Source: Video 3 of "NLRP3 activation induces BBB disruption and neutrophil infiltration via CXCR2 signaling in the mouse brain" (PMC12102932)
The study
The authors ask how the inflammasome sensor NLRP3 in neutrophils and the chemokine receptor CXCR2 relate to neutrophil entry into the mouse brain and to the blood-brain barrier.

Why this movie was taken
It belongs to a set comparing vessel permeability between groups in living, anaesthetised mice, by two-photon microscopy of the cortex through a cranial window. If Video 3, the mouse is wild type, injected with LPS (bacterial lipopolysaccharide) to induce inflammation; if Video 4, it carries an active NLRP3 mutant in neutrophils and received diluted DMSO (vehicle). 10 kDa Texas Red-dextran was injected intravenously to label the blood. Left: original red signal. Right: the same field on a rainbow intensity scale (by appearance, blue low, red high). No marker labels cells. The printed clock runs from 00:00:00 to 00:29:00, about 1 min per frame. Scale bar 50 µm.

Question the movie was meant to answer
How is the dextran signal distributed inside and outside the vessels, and does this change over about 30 min?

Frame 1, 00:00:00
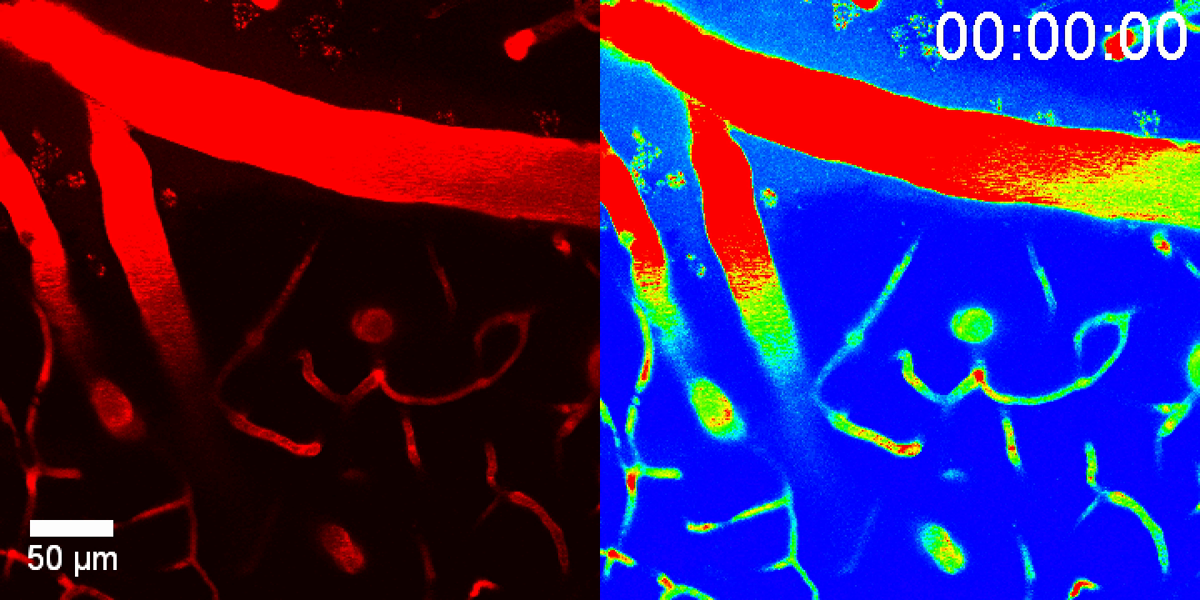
The blood-brain barrier is holding most of the dextran inside the cortical vessels as the recording starts. Endothelial cells joined by tight junctions, with little transcytosis, form this barrier, supported by pericytes and astrocyte endfeet. A 10 kDa dextran normally crosses it very slowly, so the tracer tests whether inflammation, or neutrophils with active NLRP3, has loosened it. Leakage should appear as signal rising in the tissue while plasma signal falls; the kidney also clears dextran this small, so plasma loss alone would not prove leakage.

A surface vessel about 50 µm wide, probably a pial vein, receives or gives off a branch, and capillaries supply the parenchyma below. Fine streaks in the larger lumens probably come from blood cells, which exclude dextran, moving during the scan. The parenchyma around the capillaries is near background, but a faint haze surrounds the surface vessels. It could be tracer in the meningeal or perivascular space, or out-of-focus light from the saturated lumen. Granular clusters beside these vessels resemble vesicle-filled perivascular or meningeal macrophages that have taken up dextran, though autofluorescent granules are possible. A dark spot against one vessel wall could be an attached leukocyte, but no marker identifies it.

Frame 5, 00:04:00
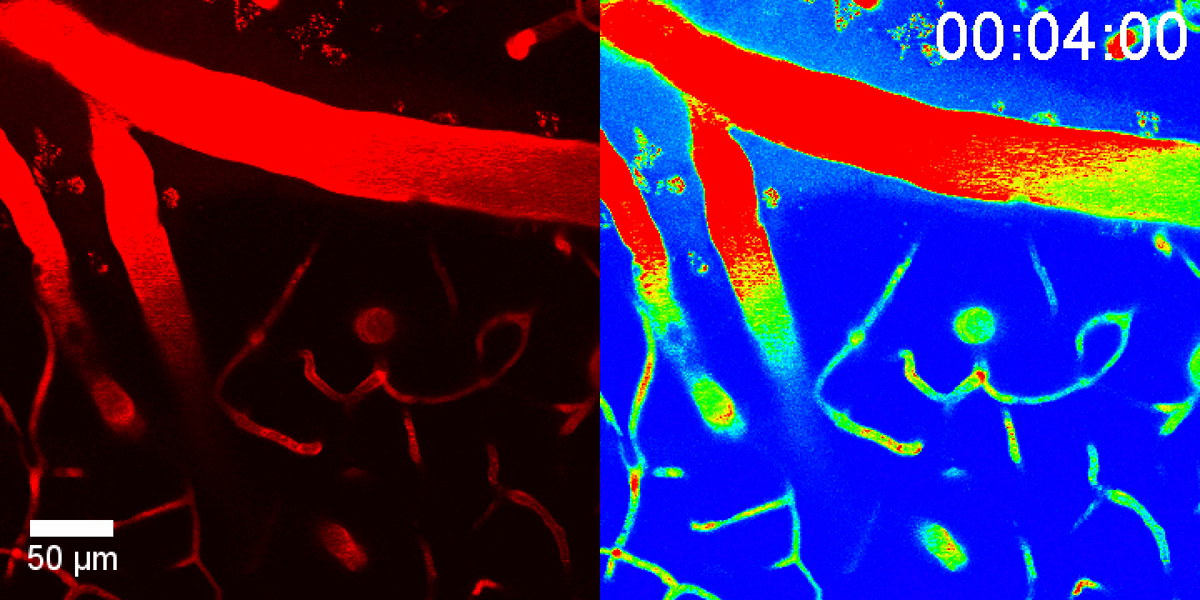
The barrier still retains the dextran: tissue around the capillaries stays near background and the surface haze has barely begun to rise. The granular cells keep their places but already brighten, which fits macrophages taking up tracer, although a slight focus shift could add to it. The clearest change is in the traffic inside the vessels.

In the smaller surface vessel, probably a venule, dark, dextran-excluding bodies appear at new places from minute to minute. One near 3 min is roughly 6 by 10 µm, and a notch indents the lumen at the wall by 4 min. These fit leukocytes rolling along or briefly adhering to endothelium; neutrophils are likely but unlabelled. The body at the wall at the start is gone by 1 min, so it was not firmly attached as I suggested.

In the capillary beside this venule, a dextran-free gap about 15–20 µm long creeps away from the venule at about 12 µm per minute from 0 to 3 min. By 4 min a gap lies in the side branch just past the next junction, cutting it off from its parent. If this is one body, a leukocyte squeezed into the capillary and crawling would explain it; freely flowing blood cells would pass within seconds. Another capillary segment loses its dextran at 1 min and refills by 2 min, probably as passing or stalled cells displace the plasma.

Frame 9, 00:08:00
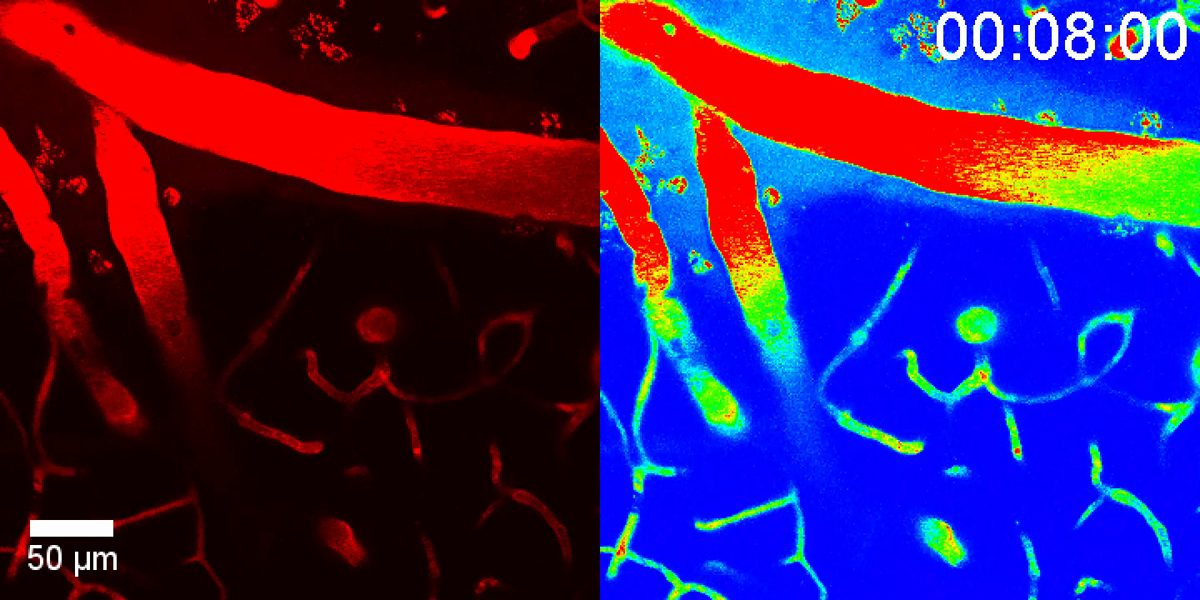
Leukocytes appear to be holding on to the venular endothelium. In the smaller surface vessel, a dextran-excluding body shifts about 7–11 µm per minute from 5 to 7 min, and a second, about 20 µm behind it, is nearly still from 6 to 8 min. If these are the same cells in successive frames, that pace fits integrin-dependent crawling and firm adhesion; neutrophils in mouse muscle venules crawl at about 10 µm per minute (PMC4007766). Rolling, which I suggested earlier, would normally carry a cell out of view within a minute. Another body holds its place in the large vessel from 6 to 8 min, and one in its branch barely moves between 7 and 8 min. The gap in the capillary side branch creeps on at about 5–8 µm per minute until 7 min. Neutrophils are plausible but unlabelled, and none is seen crossing a wall.

Haze around the surface vessels is now clearly brighter, by about a third above background since 4 min, while plasma in the unsaturated part of the large vessel dims, so slow leakage there may have begun. The deep parenchyma stays near background, so the capillary barrier still appears to hold. Some capillary profiles fade while others strengthen, so the focal plane is probably shifting slightly and may contribute to the haze and to the clearer granular cells.

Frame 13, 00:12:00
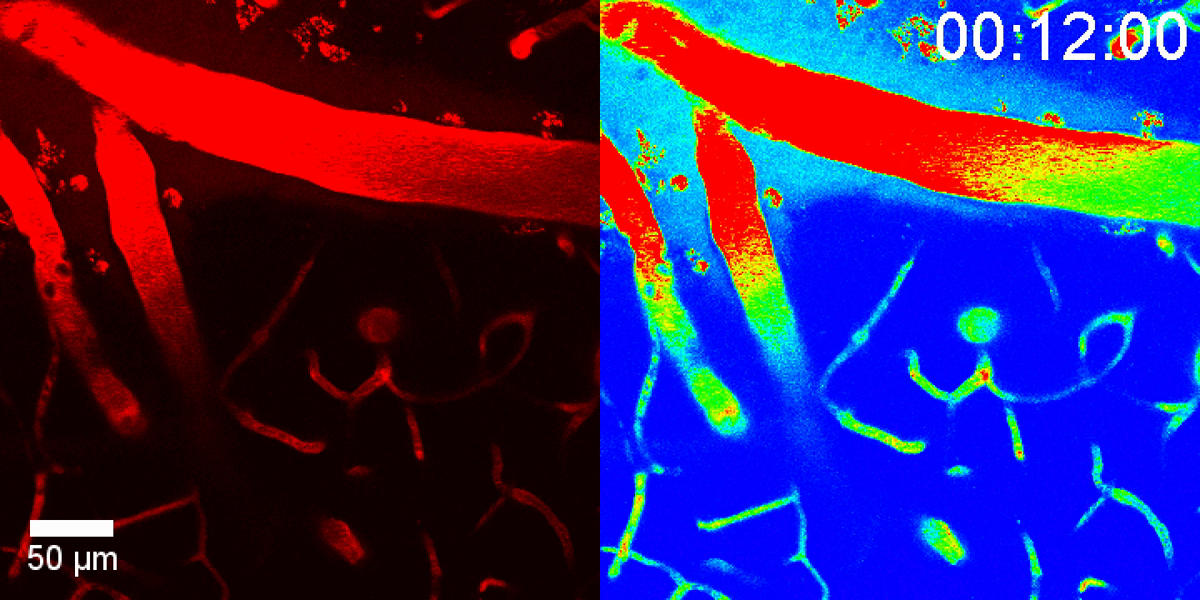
Dextran is accumulating outside the vessels, mostly in the compartment around the surface vessels. The haze there brightens steadily from 8 to 12 min, by about a quarter above background, while plasma in the unsaturated part of the large lumen dims. The large vessel keeps its width, so the focus at the surface has probably changed little, and the rise fits slow leakage, probably from pial vessels into the meningeal or perivascular space. Out-of-focus tracer from meningeal or dural vessels above could also contribute. Toward the capillary bed the haze fades into dark parenchyma within about 15 µm, so the capillary barrier there still appears to hold, perhaps helped by the glia limitans at the cortical surface.

Leukocyte traffic in the smaller venule has increased to two or three dextran-excluding bodies, about 8 µm wide, at a time. If tracked correctly, one moves only about 2–5 µm per minute from 9 to 12 min, fitting adhesion or very slow crawling, while another shifts about 7–10 µm per minute from 9 to 11 min, fitting crawling. The branch's slow body is gone by 10 min. At 12 min the dextran column in the joining capillary breaks into short pieces, probably because blood cells are packing it. None visibly crosses a wall, so the frames do not link these cells to the leak.

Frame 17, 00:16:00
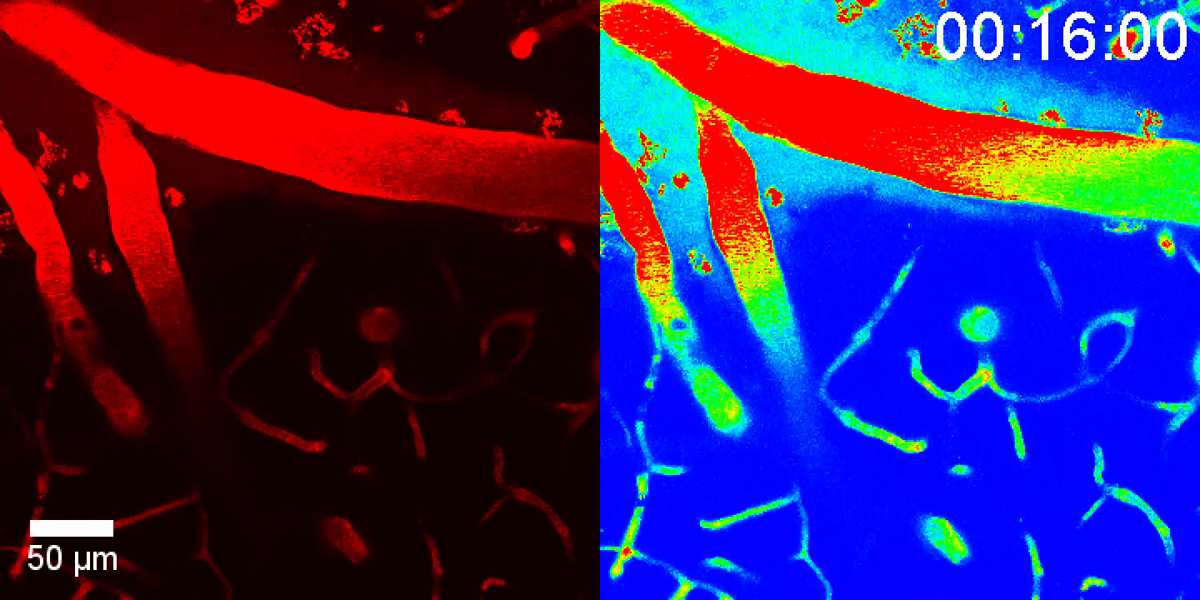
Dextran keeps building up around the surface vessels. The haze brightens again from 12 to 16 min, while the unsaturated part of the large lumen dims slightly. Out-of-focus light from that lumen should not grow as it fades, so slow pial leakage into the meningeal or perivascular space remains the likely source, with tracer from above still possible. The haze still fades out at the parenchyma, and no halo forms around the capillaries or the penetrating vessel, so the deeper barrier appears intact at this sensitivity.

In the smaller venule, a leukocyte appears where a capillary joins at 13 min and, if it is one cell, shifts only about 3–6 µm per minute through 16 min, mostly across the lumen. Sideways movement fits active crawling rather than drag by blood; in muscle venules, neutrophils crawl mainly with or across the flow, partly through the integrin Mac-1 (PMC4007766). Disturbed flow at the junction could also trap a cell there. None visibly exits.

The joining capillary now carries short plasma segments between dextran-free gaps that shift only slightly between frames. At 16 min one gap about 18 µm long lies roughly 40 µm before the junction, and a second dark body sits at the capillary's mouth. Flow there has probably almost stopped, with blood cells or deformed leukocytes queuing in the lumen; cells in the venule junction may have come from this capillary.

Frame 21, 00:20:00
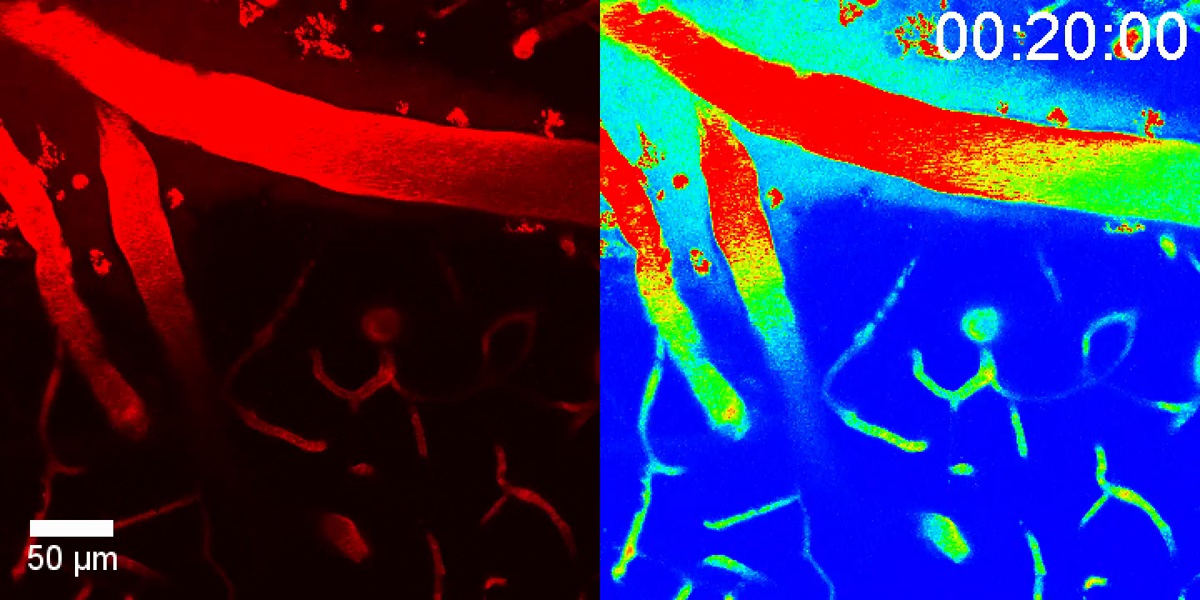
Leukocytes are probably crawling and detaching in the surface vessels while dextran keeps collecting around them. The haze brightens modestly from 16 to 20 min and still ends at dark parenchyma, with no halo around the capillaries. This fits continued slow meningeal or perivascular accumulation, although tracer from above remains possible.

In the smaller venule, the leukocyte at the capillary junction reaches the opposite wall by 17 min, stays there at 18 min and is gone at 19 min. It probably detached into the flow, but emigration cannot be ruled out: an unlabelled cell would vanish against dark tissue. A body indenting the wall about 30 µm away at 19 min could be another cell.

In the joining capillary, the long dextran-free gap creeps toward the venule at about 12 µm per minute from 16 to 18 min and reaches the mouth. By 19 min the capillary behind it has refilled and a dark spot lies at the venule's edge beside the mouth, so a leukocyte or a packed column of cells has probably been released into the venule, letting plasma flow recover. By 20 min no distinct body remains in the venule.

Along the large vessel's wall, a notch advances roughly 12 µm per minute from 18 to 20 min, if it is one cell. That pace fits crawling, far slower than free flow.

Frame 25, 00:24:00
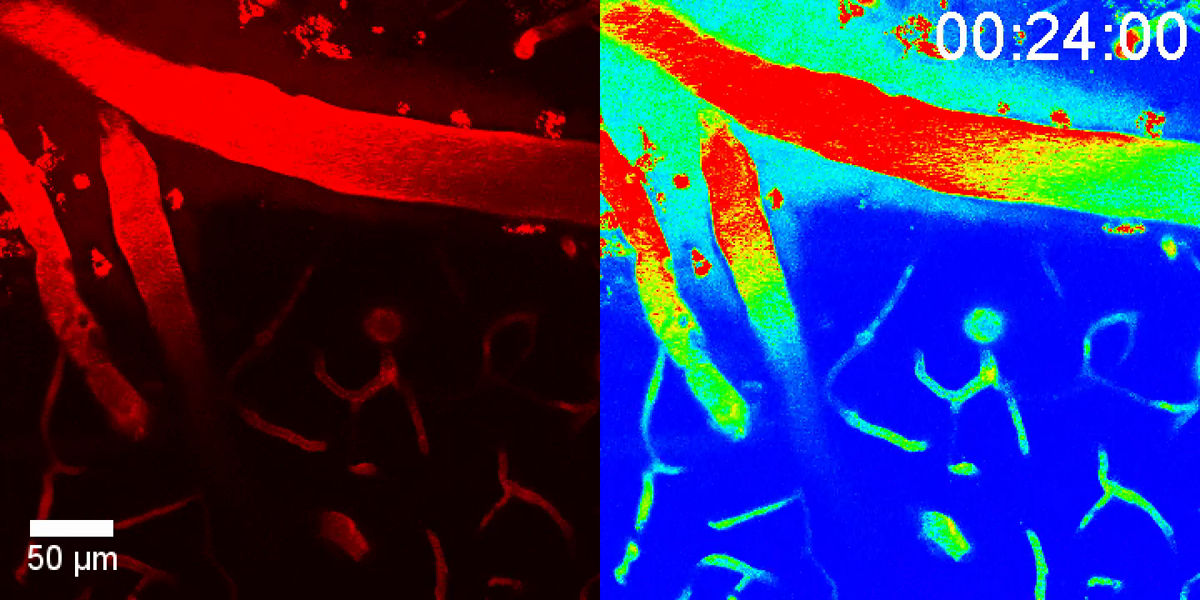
Leukocytes are probably again being held where the capillary joins the smaller venule, while dextran keeps collecting around the surface vessels. A dextran-excluding body about 6 µm wide appears near that junction at 22 min. By 23 min two lie side by side across the lumen, and the more distinct one stays within about 4 µm through 24 min, fitting adhesion. Another body indents the wall about 35 µm away at 24 min. With the same site occupied at 13–18 min, local adhesion molecules or slow, disturbed flow may favour capture there, or the capillary may deliver cells that enter slowly; neutrophils remain a guess.

Along the large vessel, the wall notch lies about 55 µm further along by 24 min. It is shallower at 22–23 min, but if it is one cell, about 13 µm per minute still fits crawling.

The haze brightens modestly while the surface-vessel plasma dims slightly, continuing the accumulation. Parenchyma around capillaries stays dark, and no dextran plume marks the leukocyte sites.

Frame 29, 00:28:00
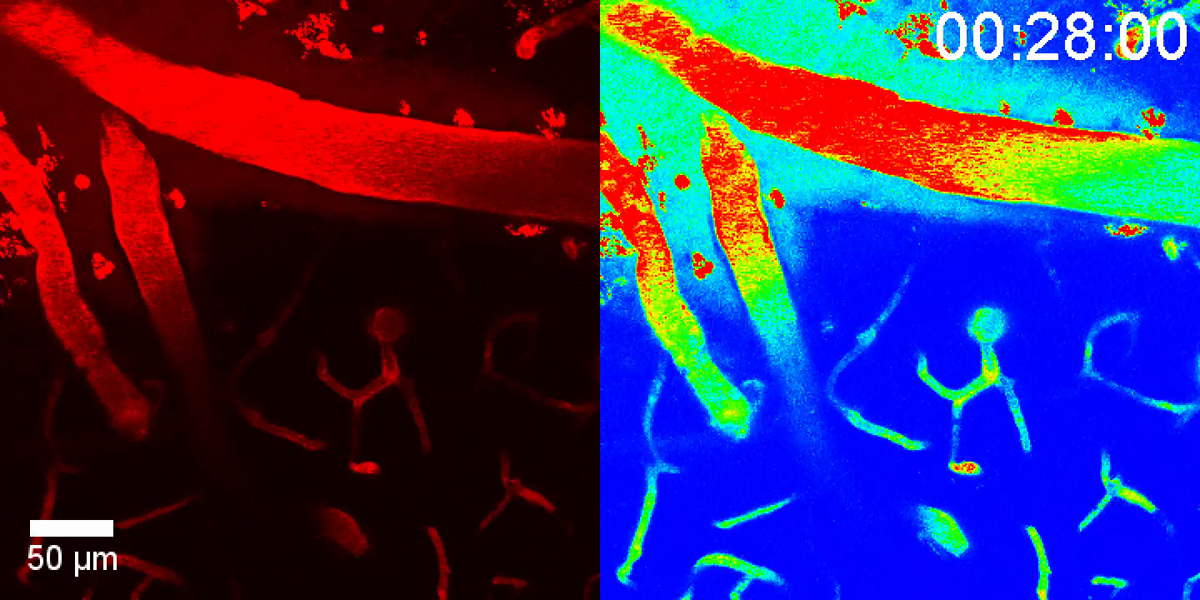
A leukocyte held at the venule's capillary junction has probably switched from adhesion to crawling. If it is one cell, the distinct dextran-excluding body there moves about 6 µm per minute along the lumen from 24 to 27 min, then is gone at 28 min. Two other bodies lie beside it at 25 min, supporting repeated capture or delivery at this site. By 28 min the lumen there is nearly clear, through detachment, deeper movement or unseen emigration. A body indenting the large vessel's branch at 27 min is gone a minute later, so it was not firmly attached.

Along the large vessel's wall, the notch moves on by about 14 and then 8 µm in the next two minutes and is lost at 27 min. A separate step lies behind that point at 28 min, so more than one leukocyte may be crawling along this wall.

Dextran close to the surface vessels no longer rises, while the outer fringe of the haze still brightens a little, as expected if tracer is spreading from a source that is running down. Parenchyma away from this fringe stays dark. The Y-shaped capillary's lower end brightens while the capillary joining the venule dims. Such profiles have been changing gradually, so a slow focal shift is the likelier cause, with plasma and blood-cell content adding fluctuations; without a surrounding halo, it does not indicate leakage.

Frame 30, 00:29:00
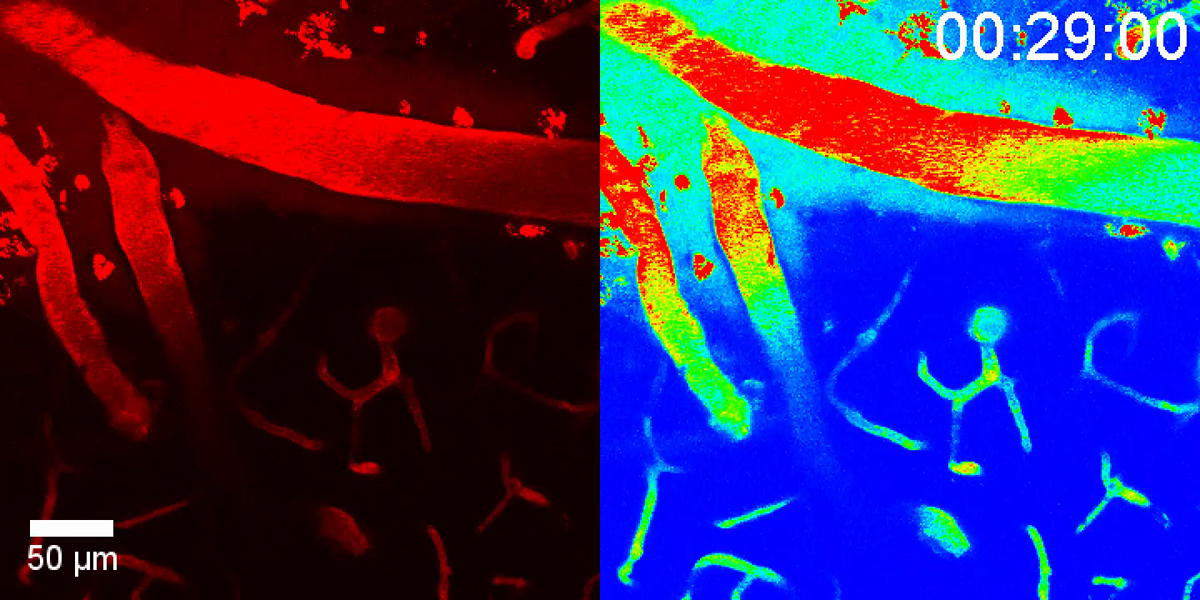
The barrier ends the recording much as it was a minute ago: dextran stays collected around the surface vessels without a clear further rise, while tissue around the capillaries remains near background. Over 29 min, the system therefore shows slow accumulation, probably in the meningeal or perivascular space, and no detectable capillary leak. The study's PBS control movie shows no such rise beside its surface vessels, which makes leakage more credible here, but one animal per condition cannot show that LPS or neutrophil NLRP3 caused it.

The capillary joining the smaller venule loses its dextran over about 35 µm next to the junction. Blood cells may be filling it again, but it was already fading, so the slow focal shift is at least as likely. The lower end of the Y-shaped capillary dims only slightly and stays much brighter than at the start, as a shifting plane would leave it.

Along the large vessel's wall, the step seen a minute ago lies about 10 µm further on. That matches the earlier crawling pace, although tissue movement during the scan could also shift it. The smaller venule holds no distinct body now; none was seen to exit.

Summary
Endothelial tight junctions and low transcytosis keep most 10 kDa dextran within cortical vessels, where it circulates until it leaks or is cleared. Dextran signal around the surface vessels was flat until about 3 min, rose steadily from 4 to 16 min, then more slowly, and levelled off after about 24 min at more than twice its starting level above background. Plasma signal, where not saturated, fell by roughly 40%. The signal outside faded into parenchyma that stayed near background, with only a slight widening of its fringe late on, and no capillary developed a halo. Slow pial leakage into the meningeal or perivascular space is the likeliest explanation. Granular cells beside the vessels brightened from the first minutes, probably by taking up tracer.

Dextran-excluding bodies, probably leukocytes, lingered in the surface vessels. In the smaller venule some barely moved (6–8 and 9–12 min), fitting adhesion, while others shifted several micrometres per minute, fitting crawling. Bodies occupied its capillary junction at 13–18 and 22–27 min, and notches advanced along the large vessel's wall at about 10–14 µm per minute from 18 min. None visibly crossed a wall. In the joining capillary, dextran-free gaps crept along at about 12 µm per minute, away from the venule at 0–3 min and toward it at 16–18 min, without evidence of leakage.

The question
The movie answers this partly. Dextran stays brightest in the vessels throughout. Outside them, it rises around the surface vessels, as comparison of 0, 8, 16 and 24 min shows, with little further gain by 29 min. Tissue around the deeper capillaries stays near background in all these frames. The fall in plasma signal may reflect renal clearance as well as leakage; plasma also dims in the study's PBS control movie.

The source of the outside signal is less certain. One optical plane cannot exclude tracer from meningeal or dural vessels above. Capillary profiles fade and appear gradually, so the plane shifted slowly, although the large vessel kept its width over most of its length. The PBS control also shows changing capillary profiles, yet no rise beside its surface vessels, which argues against focus shift as the whole explanation. One animal per condition, with unknown display scaling, still cannot show that LPS or active neutrophil NLRP3 caused the leakage.

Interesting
1. Granular cells beside the surface vessels go from speckled to near saturation between 0 and 29 min while plasma dims. Perivascular or meningeal macrophages may be endocytosing dextran, as brain border macrophages take up fluid-borne material through CD206 (PMC12713129); fixed autofluorescence alone fits poorly. Confidence is moderate, since focus drift could contribute. CD206 labelling, z-stacks and macrophage depletion would test this and whether uptake limits tracer spread.

2. Leukocytes linger repeatedly where a capillary joins the smaller venule (13–18 and 22–27 min). Local ICAM-1 or disturbed flow could favour capture from the venule, or the capillary could deliver slow cells, since a gap in it reached the mouth at 18 min. Confidence is low to moderate: this is one site with unlabelled cells. Ly6G labelling, faster imaging and integrin blockade would identify the cells and test the mechanism.

3. Dextran-free gaps about 15–20 µm long creep through the capillary joining the venule, first away from it (0–3 min, apparently on into a side branch until 7 min), later toward it (16–18 min). This may be leukocytes crawling in a capillary whose flow has almost stopped; in infected mouse skin, neutrophils crawl in capillaries by integrins and block perfusion (PMC4192594). Confidence is moderate for slow plugs, low for their identity, because packed red cells could look alike. Fast line scans with labelled neutrophils and red cells, before and after neutrophil depletion, would test it.

